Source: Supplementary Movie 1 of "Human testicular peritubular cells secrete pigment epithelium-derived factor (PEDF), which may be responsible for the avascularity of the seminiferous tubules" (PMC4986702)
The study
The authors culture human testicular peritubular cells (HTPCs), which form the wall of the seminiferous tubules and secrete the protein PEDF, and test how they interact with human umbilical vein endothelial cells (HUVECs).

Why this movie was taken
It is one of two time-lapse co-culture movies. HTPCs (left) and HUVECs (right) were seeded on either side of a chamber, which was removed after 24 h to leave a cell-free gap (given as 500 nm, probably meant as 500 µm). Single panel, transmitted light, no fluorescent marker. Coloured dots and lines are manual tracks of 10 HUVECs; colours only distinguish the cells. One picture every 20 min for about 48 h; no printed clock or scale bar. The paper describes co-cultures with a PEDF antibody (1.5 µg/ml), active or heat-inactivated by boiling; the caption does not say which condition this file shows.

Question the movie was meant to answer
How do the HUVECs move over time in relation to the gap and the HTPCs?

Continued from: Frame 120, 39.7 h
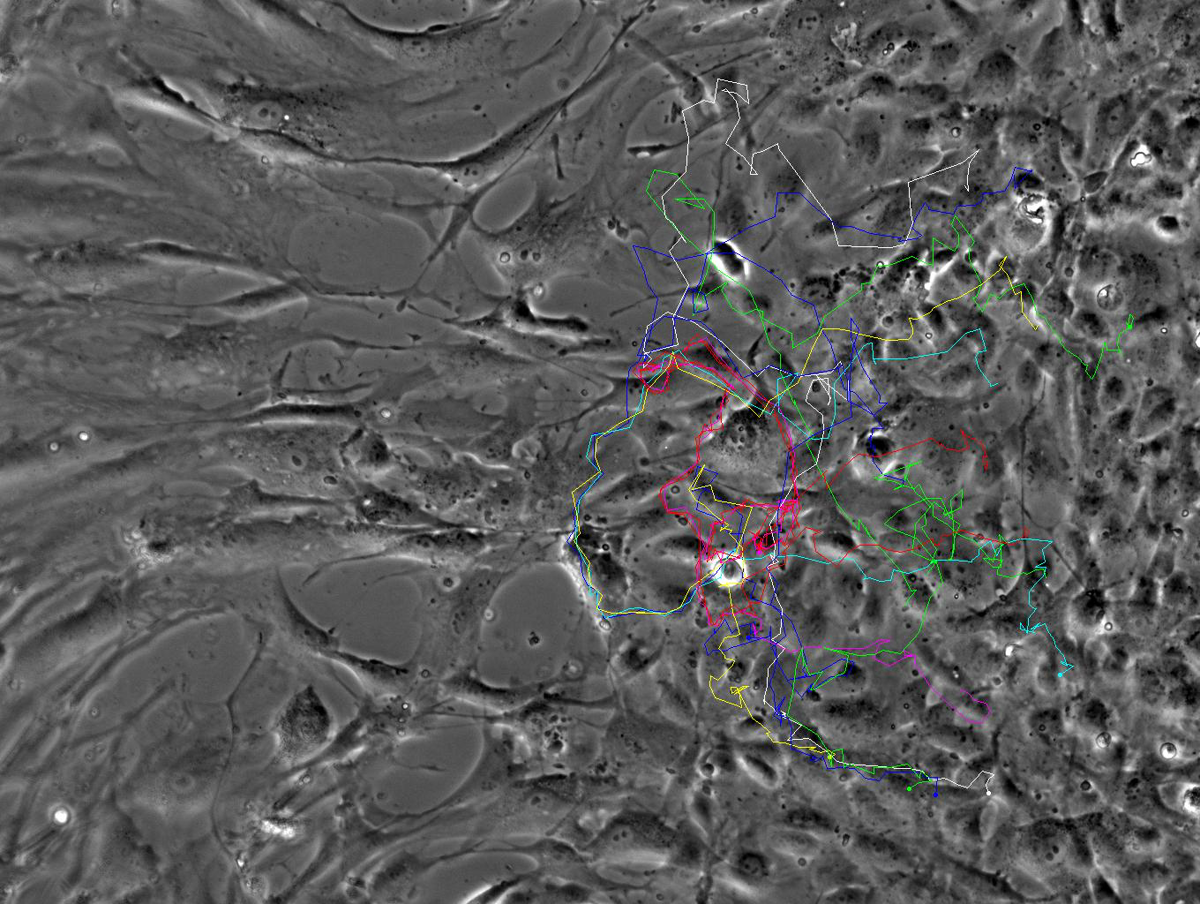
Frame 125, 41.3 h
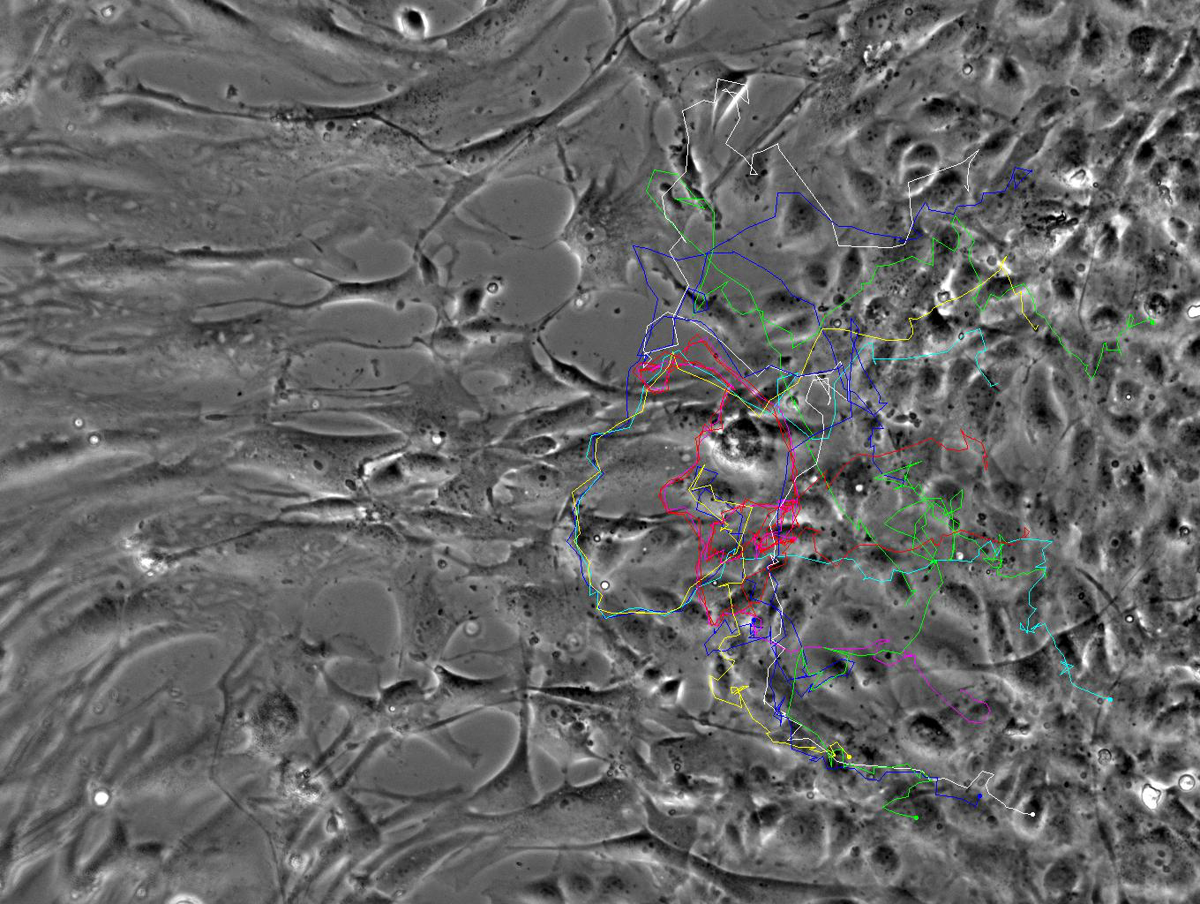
The HTPCs shift the free space again: they cover much of the central lower openings while substrate reopens near the upper HUVEC boundary. Broad, thin cell sheets probably spread over two lower pockets, but a third persists, divided by an elongated process. Above, a contracted cell is rounded at 40.7 h, irregular at 41.0 h and no longer bright by 41.3 h, as scalloped openings enlarge around it. Released adhesions under actomyosin tension probably make this room. A second HTPC contracts from 40.7 to 41.0 h, then respreads.

Several HUVECs rounded at 39.7 h flatten by 40.0–40.3 h, including the long-rounded boundary cell; division is possible, but daughters remain unclear. A large granular boundary cell stays compact and bright, more probably stressed than mitotic. A vacuolated body in the upper sheet collapses into dark clumps, suggesting degeneration.

Most tracked HUVECs whose paths lengthen drift deeper into the sheet, although one lower cell moves mainly along it. The new space does not draw them back, but this alone cannot implicate PEDF.

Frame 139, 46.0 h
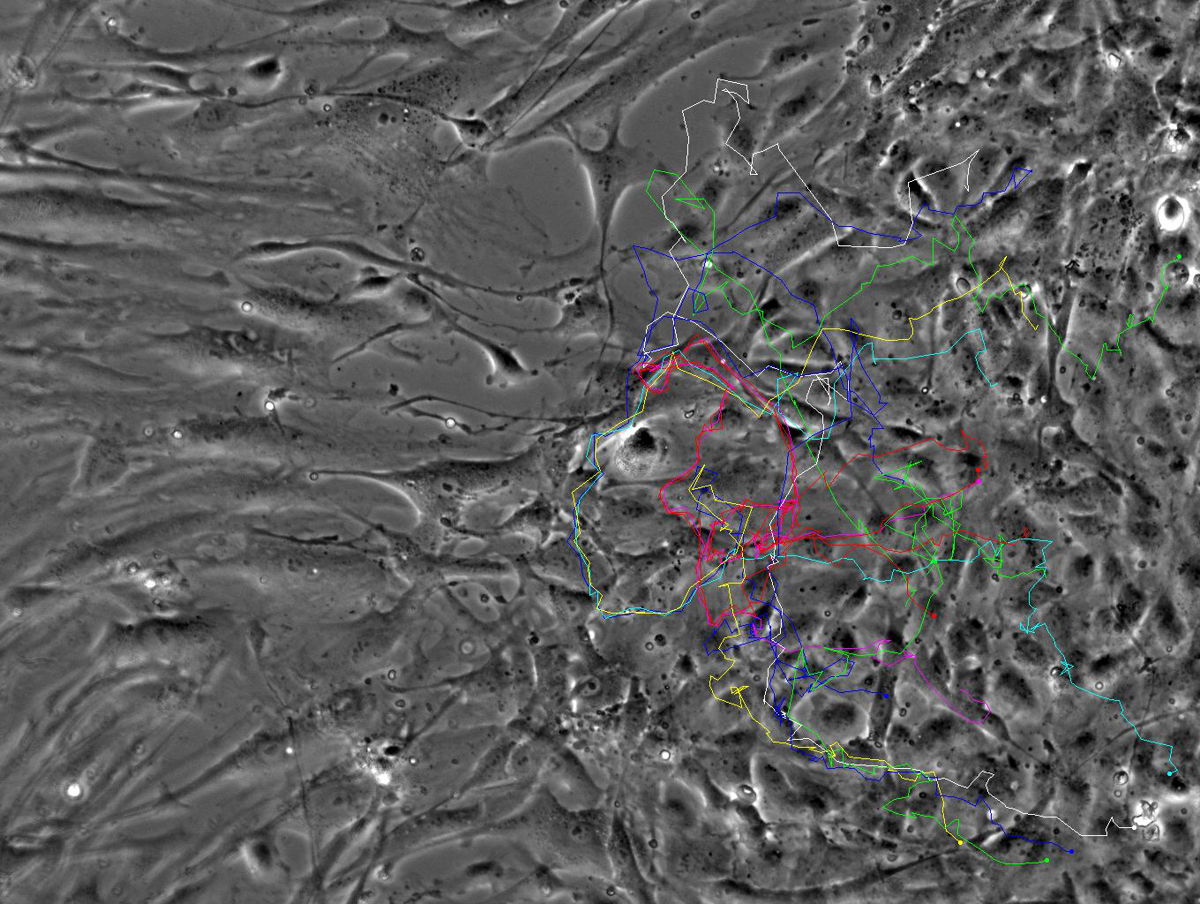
The last boundary-associated HUVECs now join an inward drift that carries the whole sheet, while HTPCs close the lower space and open it above. A tracked pair long held near the boundary travels well inward between about 42 and 45.3 h; the lower group, rightmost cells and another boundary cell also lengthen their paths away from the HTPCs. The rear rows move inward at about 8 µm/h, taking the gap as 500 µm, faster than in any earlier interval and faster than cells beside the boundary, so the sheet is being stretched rather than shifted as a block. Directions still differ, so repolarisation after contact, neighbour guidance and sheet flow all fit, without implicating PEDF.

HTPCs cover the persistent lower pocket by 43.7 h, probably by spreading thin lamellae. Above, several openings merge into a broad space by 43.0 h, probably as adhesions release under tension. By 46.0 h a thin, branched cell divides it and fine processes cover part of its HTPC side. A boundary cell rounded there at 45.3 h is no longer bright, without visible daughters.

The large granular boundary cell appears to shift toward the HTPCs and flatten somewhat, so it is probably viable. Inside the sheet, the dark clumps scatter, supporting degeneration, while another HUVEC is rounded at 46.0 h, possibly entering mitosis.

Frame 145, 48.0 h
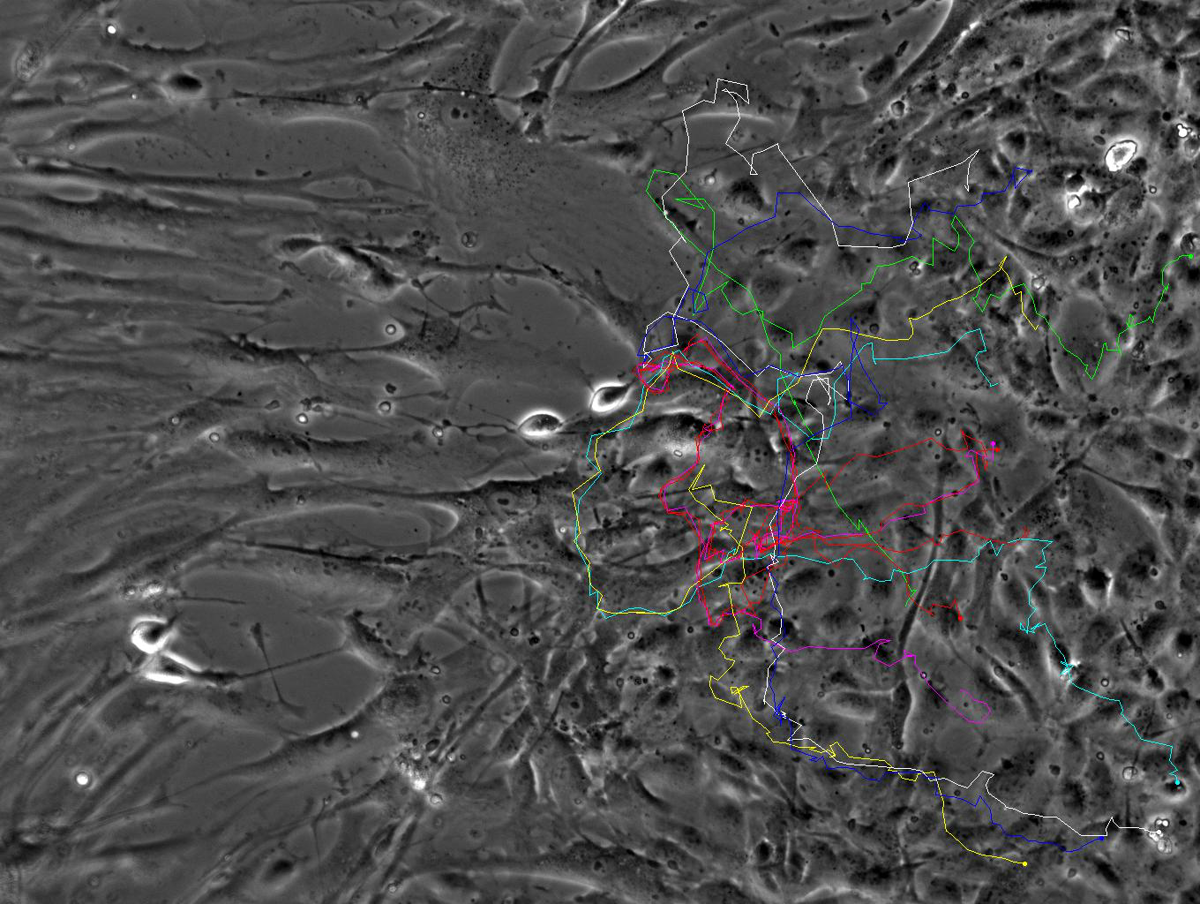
The HTPCs again cover the upper opening while opening space lower down, and one probably divides. A broad, thin lamella spreads to the upper HUVEC boundary from about 47.0 h, replacing the branched cell there and leaving only a lower strip open. Farther back, an HTPC contracts at 47.0 h, is drawn out at 47.3 h, rounds at 47.7 h and gives way to paired bright bodies at 48.0 h. Fine strands remain in its vacated space, probably retraction fibres that could guide respreading. A boundary cell of uncertain type rounds at 47.7 h; at 48.0 h a second bright body lies where its flat neighbour had been, so two neighbours have more probably contracted in turn than one cell divided.

The HUVEC rounded at 46.0 h flattens, while another stays bright and irregular from 47.0 h, probably contracting or degenerating.

The inward drift of the HUVEC rows slows to about half its earlier pace, and cells beside the boundary no longer retreat as a group, though several tracked HUVECs still move inward; tracks missing at 48.0 h do not imply cell loss. The movie therefore ends with early advance replaced by withdrawal of most tracked cells and of the sheet behind them, but without a control neither contact nor PEDF can be identified as the cause.

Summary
HTPCs and HUVECs close a gap in different ways, then form a lasting but dynamic boundary from which the HUVEC sheet slowly withdraws. Until they meet at about 10.7 h, HUVECs advance as a loose sheet across roughly half the gap: edge cells push lamellae forward and followers fill in, probably helped by release from crowding. HTPCs enter more slowly as individuals with long processes. From about 11.7 to 15.3 h the sheet stalls, its rear rows first, and edge cells move along the HTPCs. Tracked cells begin to turn back by 17.3 h. From about 21 h rows well behind the boundary drift away from the HTPCs at about 5–8 µm/h (taking the gap as 500 µm) for most of the remaining time, although some cells return or linger. Paired bodies, and one cell with a plate-like bar at 36.7–37.0 h, show that HUVECs keep dividing. HTPCs keep bridging and reopening pockets, probably through adhesion turnover under actomyosin tension, and turn to lie across the former gap. One HTPC probably degenerates at 20.0–21.0 h and another probably divides at 47.0–48.0 h. PEDF may contribute, but nothing here isolates it.

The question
The movie answers this well for the sequence, not for the cause. HUVECs advance toward the HTPCs (0–10.7 h), stall and travel along them (11.7–15.3 h), then withdraw. The cell that travelled farthest turns away at about 16 h, and one track that followed it ends more than one original gap width deeper at 48.0 h; several tracks finish deeper than any tracked cell began. The withdrawal also involves untracked cells: rear rows lose all their early forward progress and end behind their starting point, while HUVECs beside the boundary retreat less and still occupy part of the former gap. Merged, split and missing tracks mean there are not ten independent paths. In the companion movie, HUVECs cross most of the gap and the rear rows show no sustained return. That difference fits a change in repulsion, but each condition is represented by one field and the antibody state of neither is given here. In another confrontation assay, both keratinocytes and fibroblasts stopped at a sharp border, whereas fibrosarcoma cells were repelled (PMC6589087); this movie shows a stall followed by withdrawal.

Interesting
1. The HUVEC stall and reversal show more strongly in rows behind the boundary than at it (11.7–15.3 h; 21.0–46.0 h). Repulsion could be relayed through junctions, a diffusible factor could reach the whole sheet, or cells could be drawn into room behind them. I am fairly sure of the flow, not its cause. Nuclear-labelled HUVECs with HTPCs, HUVECs or no cells opposite, with active or boiled PEDF antibody and with junctions blocked, would separate these.

2. HUVECs leave substrate exposed by retracting HTPCs largely unused (26.3–29.0 h). HTPCs may leave inhibitory matrix or secrete inhibitors, or the retreating sheet may simply have no drive to enter. The observation is fairly secure, the cause open. Scratching the HUVEC sheet late, and seeding fresh HUVECs on decellularised HTPC matrix, would separate these.

3. HTPCs at the margin lie nearly parallel to it until about 15.3 h, turn between then and 29.0 h, and lie across the gap by 32.7 h, as they still do at 48.0 h. Migration, mutual guidance or matrix alignment could reorient them. I am confident of the change, not the mechanism. Actin and fibronectin imaging, with myosin inhibition and HTPC-only cultures, would test it.

